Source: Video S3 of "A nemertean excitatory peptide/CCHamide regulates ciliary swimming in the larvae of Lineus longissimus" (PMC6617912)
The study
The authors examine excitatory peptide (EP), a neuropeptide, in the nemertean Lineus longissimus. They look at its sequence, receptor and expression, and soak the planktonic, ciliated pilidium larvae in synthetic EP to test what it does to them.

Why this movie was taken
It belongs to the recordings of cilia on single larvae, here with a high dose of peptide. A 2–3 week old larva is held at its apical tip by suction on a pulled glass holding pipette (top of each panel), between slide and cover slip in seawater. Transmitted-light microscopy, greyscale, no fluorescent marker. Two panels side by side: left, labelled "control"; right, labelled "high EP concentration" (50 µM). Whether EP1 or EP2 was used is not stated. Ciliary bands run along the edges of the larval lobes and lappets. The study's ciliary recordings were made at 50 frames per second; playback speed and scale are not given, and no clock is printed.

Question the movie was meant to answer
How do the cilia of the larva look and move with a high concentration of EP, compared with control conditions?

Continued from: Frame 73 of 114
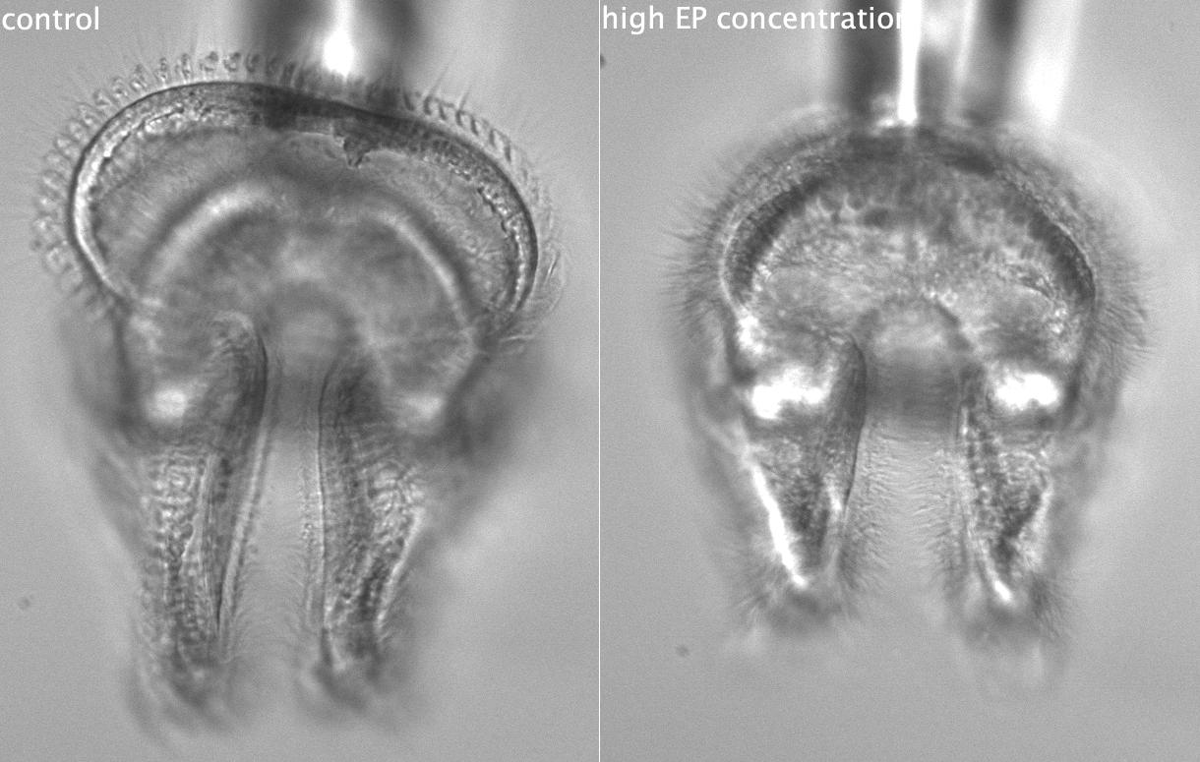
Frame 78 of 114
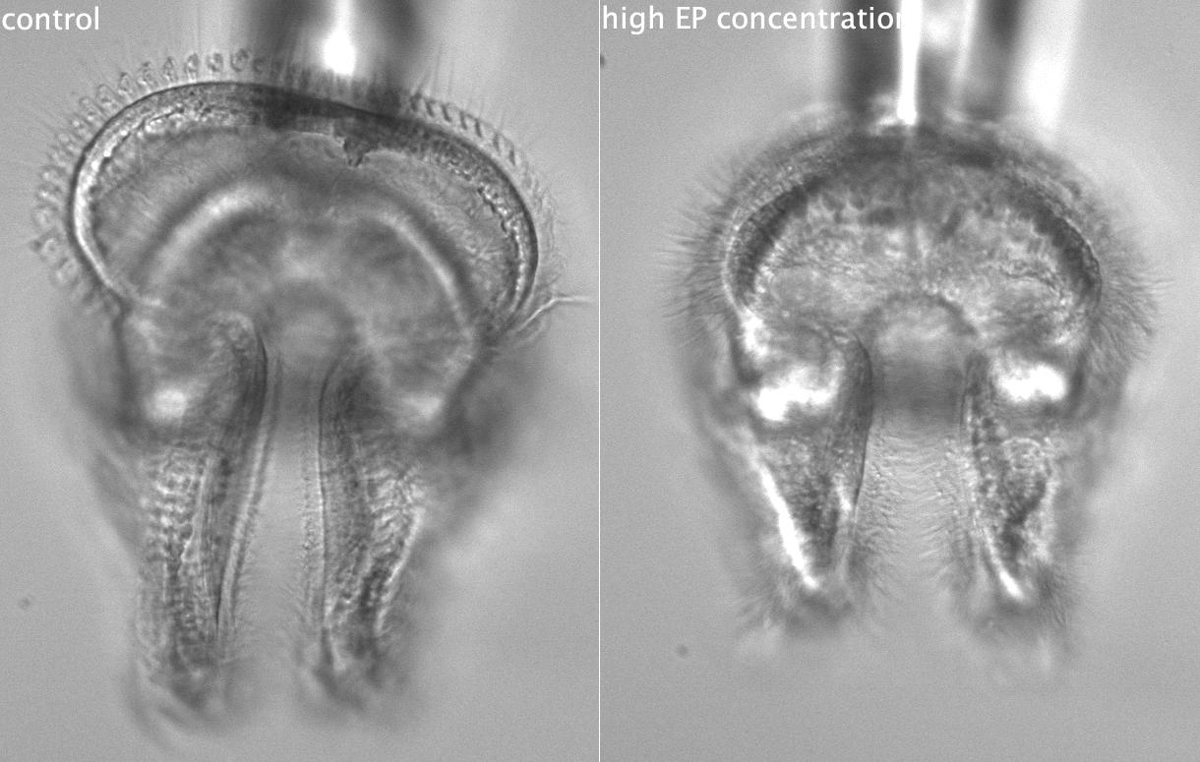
The EP larva begins to swing on its pipette while its cilia remain uncoordinated. After the long quiet stretch, both lappets move to the same side within the last few frames, and the lappet on that side also rises, while the pipette stays fixed and equally sharp. The whole body is therefore turning about its held apex, by a little over one degree so far, and not merely changing focus. Uneven ciliary thrust, muscle or water movement could each cause it. The same turn sharpens the outstretched shafts on one flank of the dome, where they appear straight or gently curved. Between the lappets, the fine cilia keep their slant but rearrange in detail. No curls or wave appear in either place, and lappet length is unchanged.

In the control, the shafts at the lower dome margin alternate between positions nearer the body and further out in successive frames, ending fully extended, while the dome's metachronal curls persist. More than one such shaft can be seen at a time, spaced along the margin, which fits crests of one wave.

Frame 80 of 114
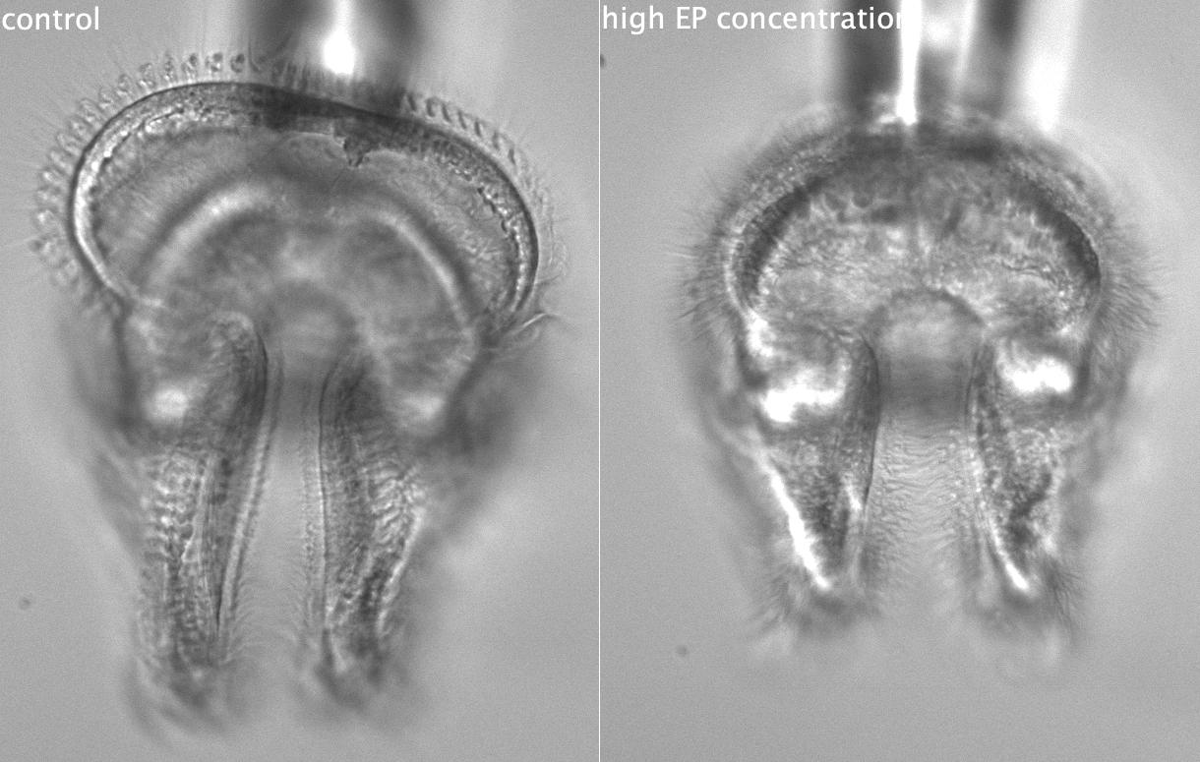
The EP larva keeps swinging about its held tip, and its cilia still show no coordinated beat. The lappets travel further to one side, about two and a half degrees in all, while the pipette does not move, so the sharper arch and changed view of the inner lappet edge come from the turning body. Wavy rows again span the gap where fine fringes had reached in from each margin, probably because the turn brings the two sets of cilia into overlap. The rows look like long cilia in similar curved postures, not a travelling wave, although small irregular movements continue within them.

The dome keeps its extended fringe, and lappet length does not change, so there is no sign that the peptide's effect is reversing. The swing could come from uneven thrust of the cilia, from muscle or from water movement; the frames cannot separate these. In the control, which stays still on its own pipette, the next wave crest at the lower dome margin appears nearer the base, and the dome's metachronal curls persist.

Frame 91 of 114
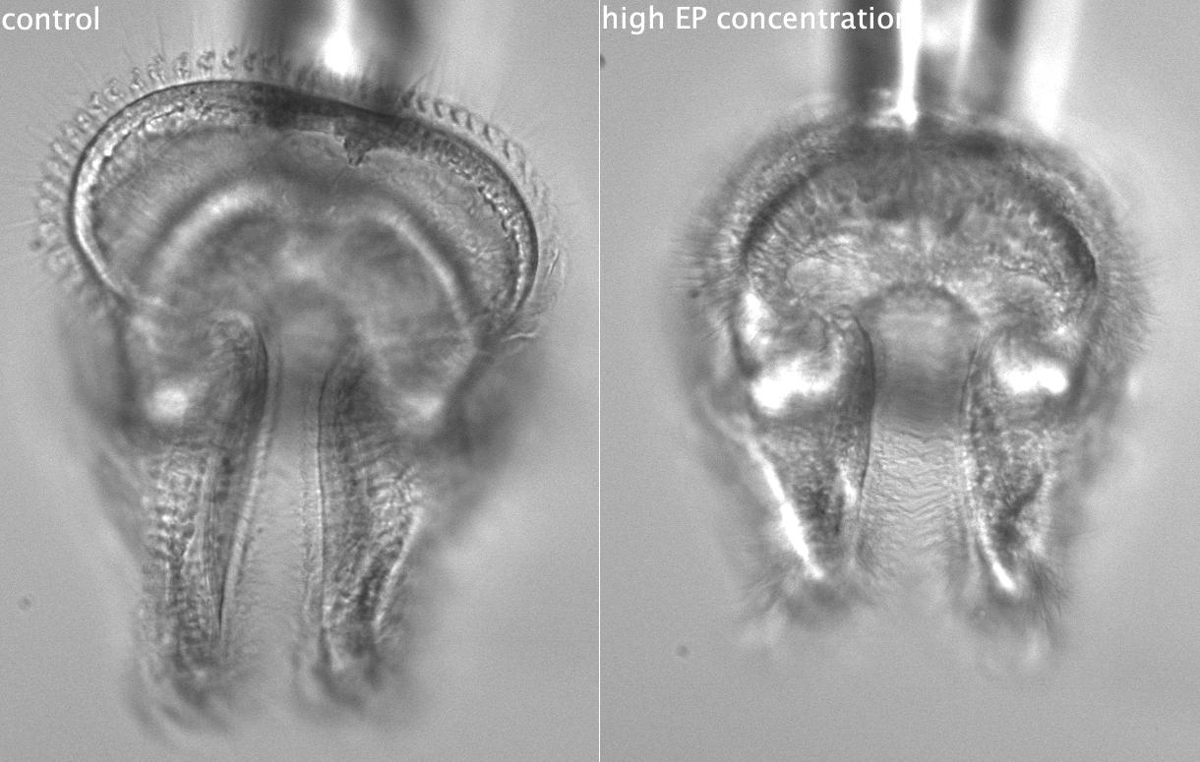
The EP larva completes its sideways swing, hangs there for several frames and then begins to swing back, while its cilia stay uncoordinated. The turn stops at about three degrees; in the last three frames both lappets move back the other way and the dome is drawn slightly toward the pipette. The pipette stays fixed, so this is movement of the larva rather than refocusing, and it brings the granular dome epithelium and a smooth oval area within the dome into view. Muscle, uneven thrust or water movement could return the body; no clear shortening of the lappets accompanies it.

Between the lappets, the fine wavy rows span nearly the whole gap, probably because cilia from the two inner margins meet or overlap there. While the larva hangs still, the rows keep much of their layout and shift only in detail, without the repeat of a beat. The dome fringe stays outstretched and wavers irregularly.

In the control, the shafts at the lower margin and the metachronal curls keep cycling, so its motors are still completing strokes.

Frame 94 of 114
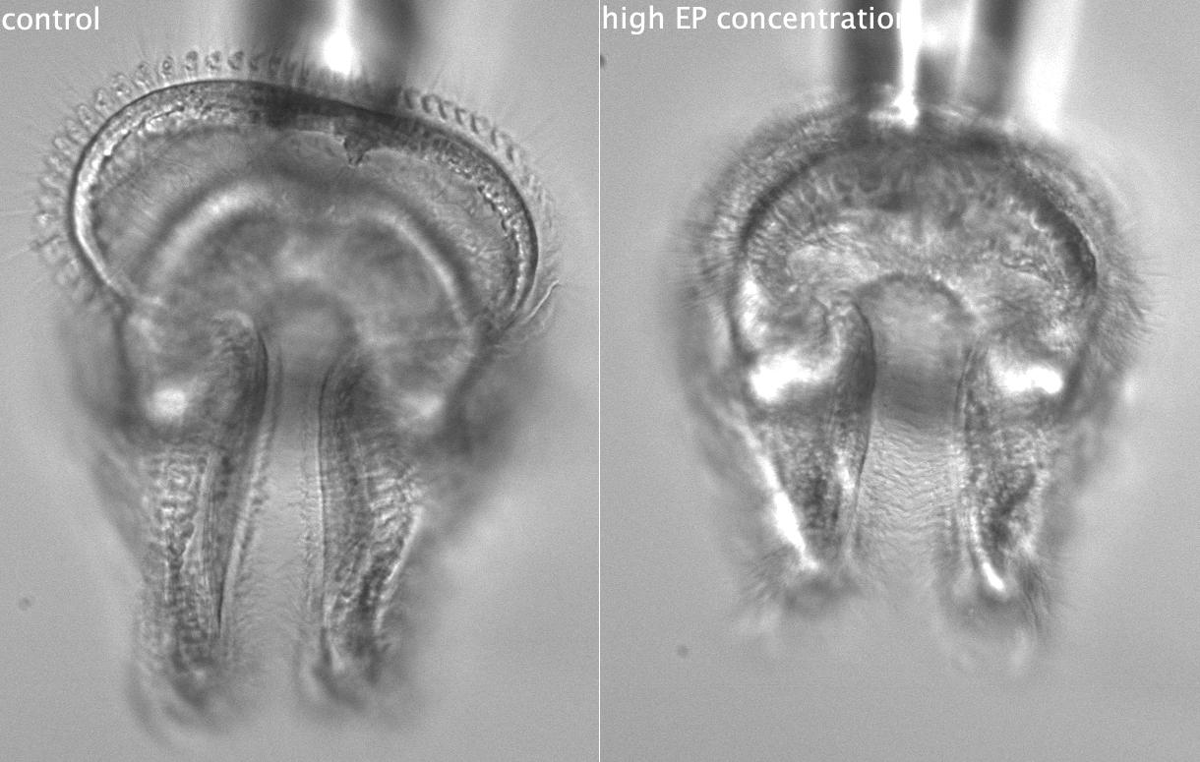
The EP larva swings back quickly about its held apex while its cilia stay uncoordinated. Within three frames the body turns by about one and a half degrees and the dome is drawn further toward the fixed pipette. The arch sharpens and the fine rows between the lappets lose some of their zigzag during the turn, so part of that change is simply a new view of the same cilia; they still span the gap without a travelling wave. Along the dome flanks, the outstretched shafts lean and cluster differently from frame to frame. Lappet length stays steady, so a pull by muscle is not established, though a muscle near the apex could tilt the body without shortening the lappets.

In the control, the body stays in place. The shafts at its lower dome margin are seen in different positions in each frame, and the dome's curls change phase while keeping their spacing. A full coordinated beat is therefore obvious at this sampling, which makes its absence in EP more convincing.

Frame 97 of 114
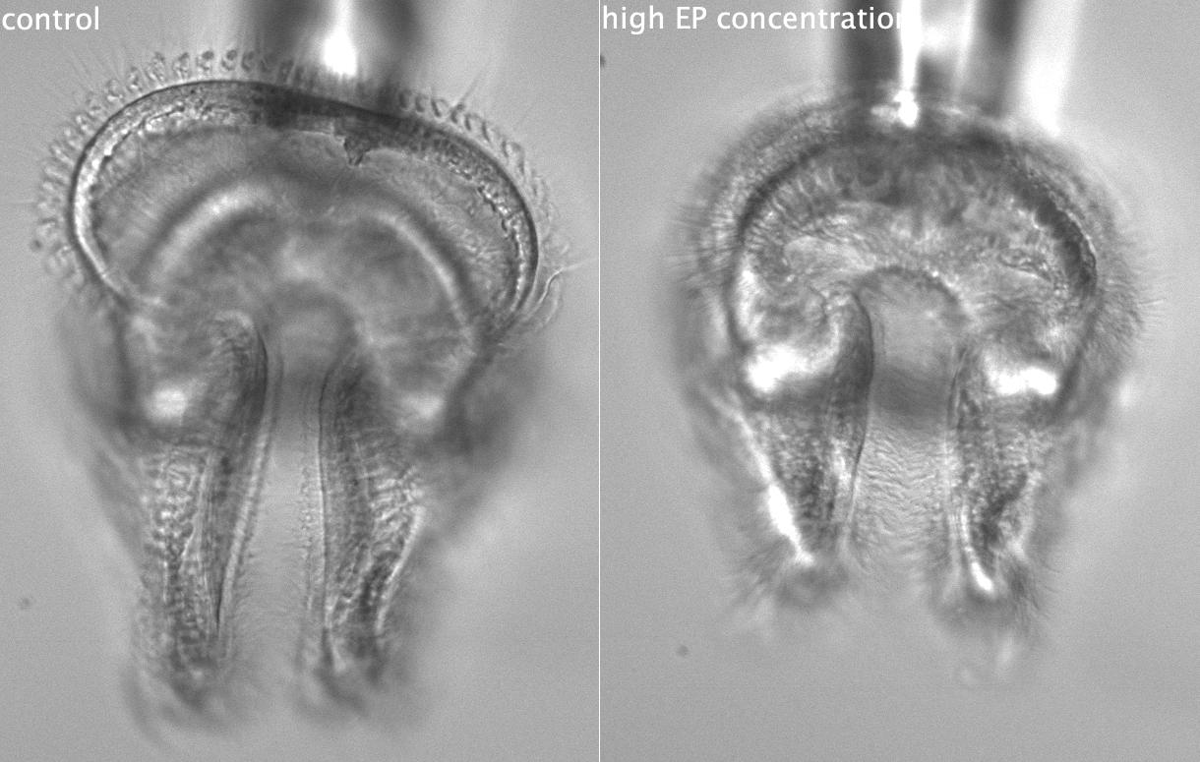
The EP larva finishes its return swing, passing slightly beyond its starting angle, and its cilia go on wavering without a shared beat. The lappets still move sideways in each frame and the dome ends closer to the pipette than before, so the body is not yet a steady reference. The fine rows across the gap change from fairly smooth waves to a more broken zigzag. The turning explains part of this, but like changes occurred when the body was still, so small irregular bends of the cilia probably contribute. No wave can be followed across the rows. The fringes on the dome flanks and lappet tips remain splayed outward, and lappet length is unchanged.

In the control, the shafts at the lower margin lie closer to the body, then further out, then closer with straight tips pointing away, while the dome's metachronal curls alternate. Those cilia are still completing the large bends that EP-treated cilia lack.

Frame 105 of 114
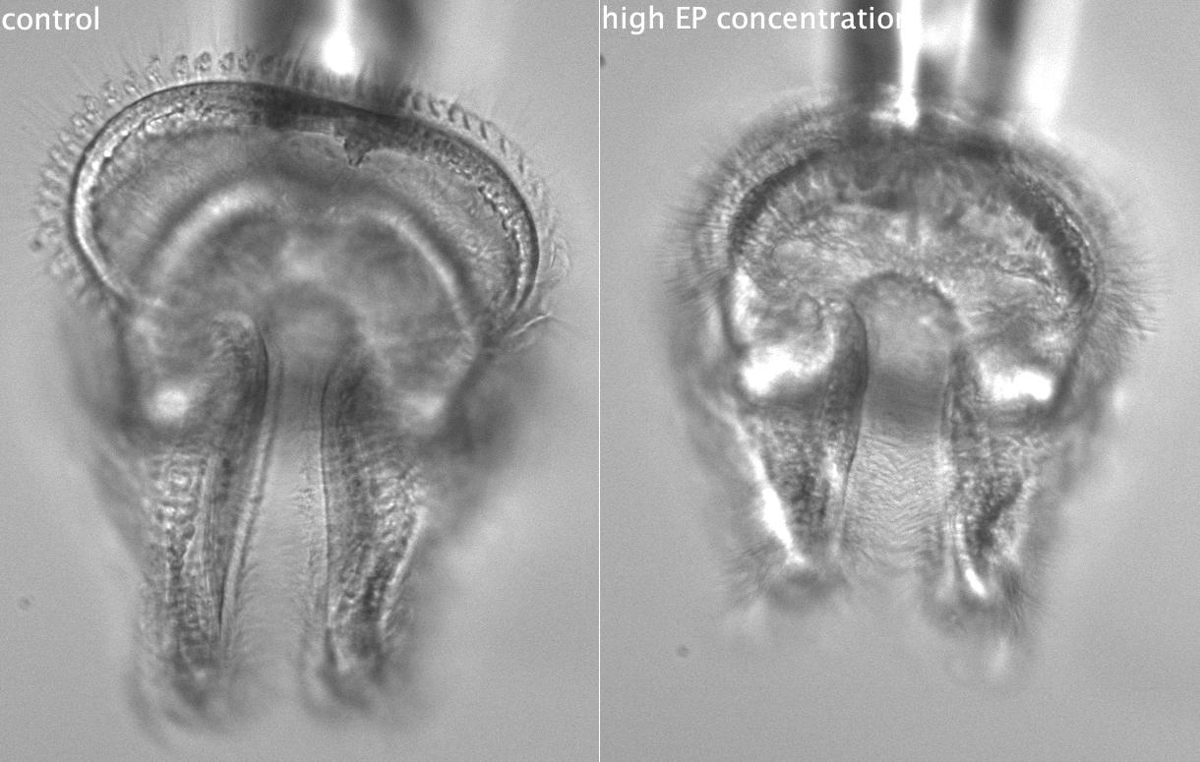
The EP larva's cilia remain extended and uncoordinated, and the pattern between its lappets now looks like two opposing sets of long cilia that slant in from each inner margin and meet near the midline. The irregular zigzag turns into more orderly, chevron-like rows, without a wave that can be followed across them. The body pauses at the end of its swing and then starts to sink away from the pipette again, which explains part of the new view. During the pause the rows still rearrange in detail, so small irregular movements continue. The fringes on both dome flanks resolve into splayed shafts that keep much of their layout while their lean wavers. Lappet length barely changes, so muscle shows no clear new response.

In the control, a long shaft stretches far out from the lower dome margin and then gives way to others lying nearer the body at two places along it, while the metachronal curls continue. The EP larva's cilia, now sharply resolved on both flanks, show no comparable stroke and no sign of recovery.

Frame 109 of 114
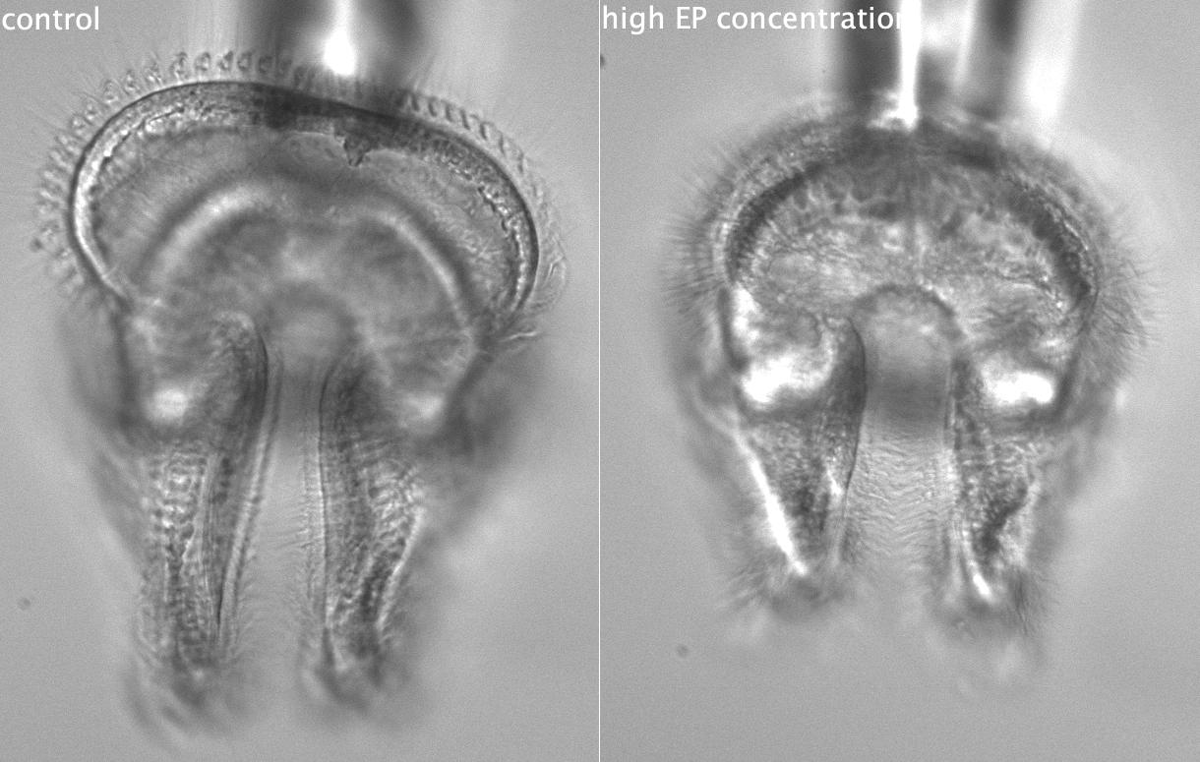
The EP larva settles back away from its pipette while its cilia stay out of step, with no sign that a coordinated beat is returning. The body drops by nearly 2% of its length and turns back by about a degree with the pipette fixed, a further swing of the held larva. The two opposing sets of cilia between the lappets keep their chevron layout, meeting near the midline, while single rows sharpen, soften or shift; none can be followed as a travelling wave. On one dome flank, neighbouring shafts gather into clusters with bent tips that differ from frame to frame. They are therefore bending, but by small amounts and without a common rhythm. Lappet length is unchanged, so muscle neither relaxes nor shortens visibly.

In the control, the long shafts at the lower dome margin again appear at different places and angles along it, while the dome's curls keep their spacing. Their motors are still driving the large, ordered bends that EP-treated cilia do not show.

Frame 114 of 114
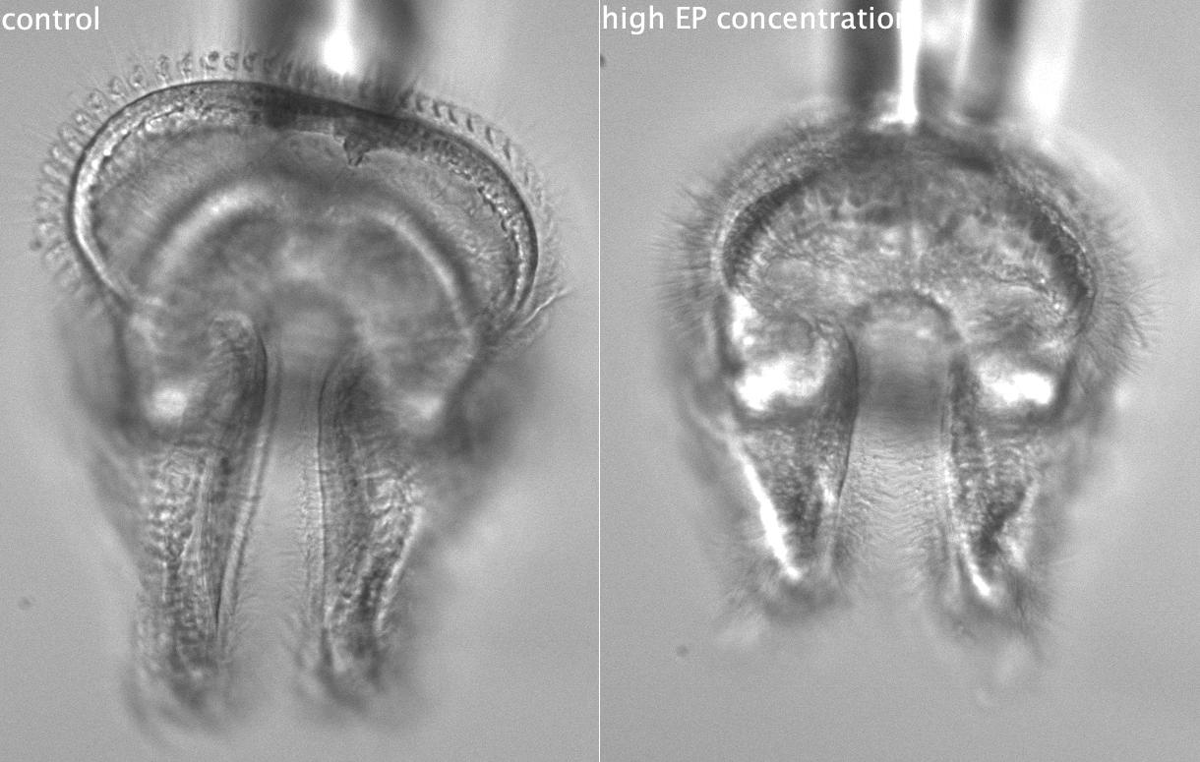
The control larva's cilia are still cycling at the end. Long shafts at the lower dome margin stand further out or closer in from frame to frame, and the dome's curls keep their metachronal spacing.

Under EP, the cilia look different and are still not motionless. The dome fringe varies between splayed rays and bushier, swept arrangements, and cilia low on one flank finish bent into a curved cluster. The rows between the lappets lose some of their chevron definition while the body settles only slightly, so small movements of the cilia themselves probably contribute. The changes follow no readable rhythm, and no cilium is seen completing the curl of a recovery stroke. Coordinated, full strokes are thus absent to the end, while irregular bending persists. A faster full beat would still leave some cilia caught in curls, so the sampling alone does not explain the straight fringe; the speed of the small movements remains unknown.

The body stays compact without further shortening. EP could act through nerves or directly on ciliated cells; the movie cannot distinguish these.

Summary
A pilidium swims and feeds with cilia whose dynein motors cycle slightly out of phase, giving metachronal waves. Probably nerves set the beat, while muscle shapes the lobes and lappets. No clock is printed, so times are frame numbers.

In the control (frames 1–114), dome curls keep even spacing and alternate between two arrangements, repeating about every second frame; the lappets do nearly the same. Long shafts at the lower dome margin are probably crests of the same wave. The body stays still except for a brief twitch (30–33, easing back by about 43), through which the wave persists.

Under EP, the dome carries an outstretched fringe without curls. Its shafts, and the rows of cilia between the lappets, waver irregularly throughout, even while the body is still (44–73). The view changes by refocusing at about 36–43. Later, the larva itself swings on its fixed pipette: about three degrees to one side (76–82), back and beyond (89–101), then away from the pipette (102–114). It stays compact, with no clear new shortening or recovery.

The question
The movie answers how the cilia look and partly how they move. With high EP, the regular metachronal beat seen in the control is absent from dome and lappets: cilia stay extended, bend by small irregular amounts and show no repeat or readable wave (compare 1, 42, 58, 73 and 114). They are neither fully arrested nor completing normal strokes, because no cilium is seen curling in recovery.

This differs from the study's recording at 5 µM EP2, where regular curls persist, and from the rise in beat frequency reported for EP1 and EP2 in this species (PMC7017327). The high dose may therefore have a different effect, but one larva per condition cannot establish cause. Beat rates cannot be given, because the control repeats near the sampling limit and playback speed is unknown.

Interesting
1. EP cilia move without order (44–73). Either each ciliated cell is driven on its own, or shortened strokes no longer couple neighbours through the water. I am confident of the irregular movement, not of the cause. High-speed tracking of single cilia across a dose series, with washout, would test it.

2. The EP larva swings on its pipette while the control barely moves (76–101). Uneven ciliary thrust, muscle or water movement could cause this; the swing is certain, its cause is not. Filming with a muscle relaxant and with tracer particles for flow would separate these.

3. The EP larva is compact from the first frame, with shorter lappets and a granular dome wall. Sustained muscle contraction could explain this, but so could size, tilt or suction; confidence is low to moderate. Filming the same larva before, during and after washout, with labelled muscle, would separate these. Blocking neural transmission would then test whether EP acts through nerves.

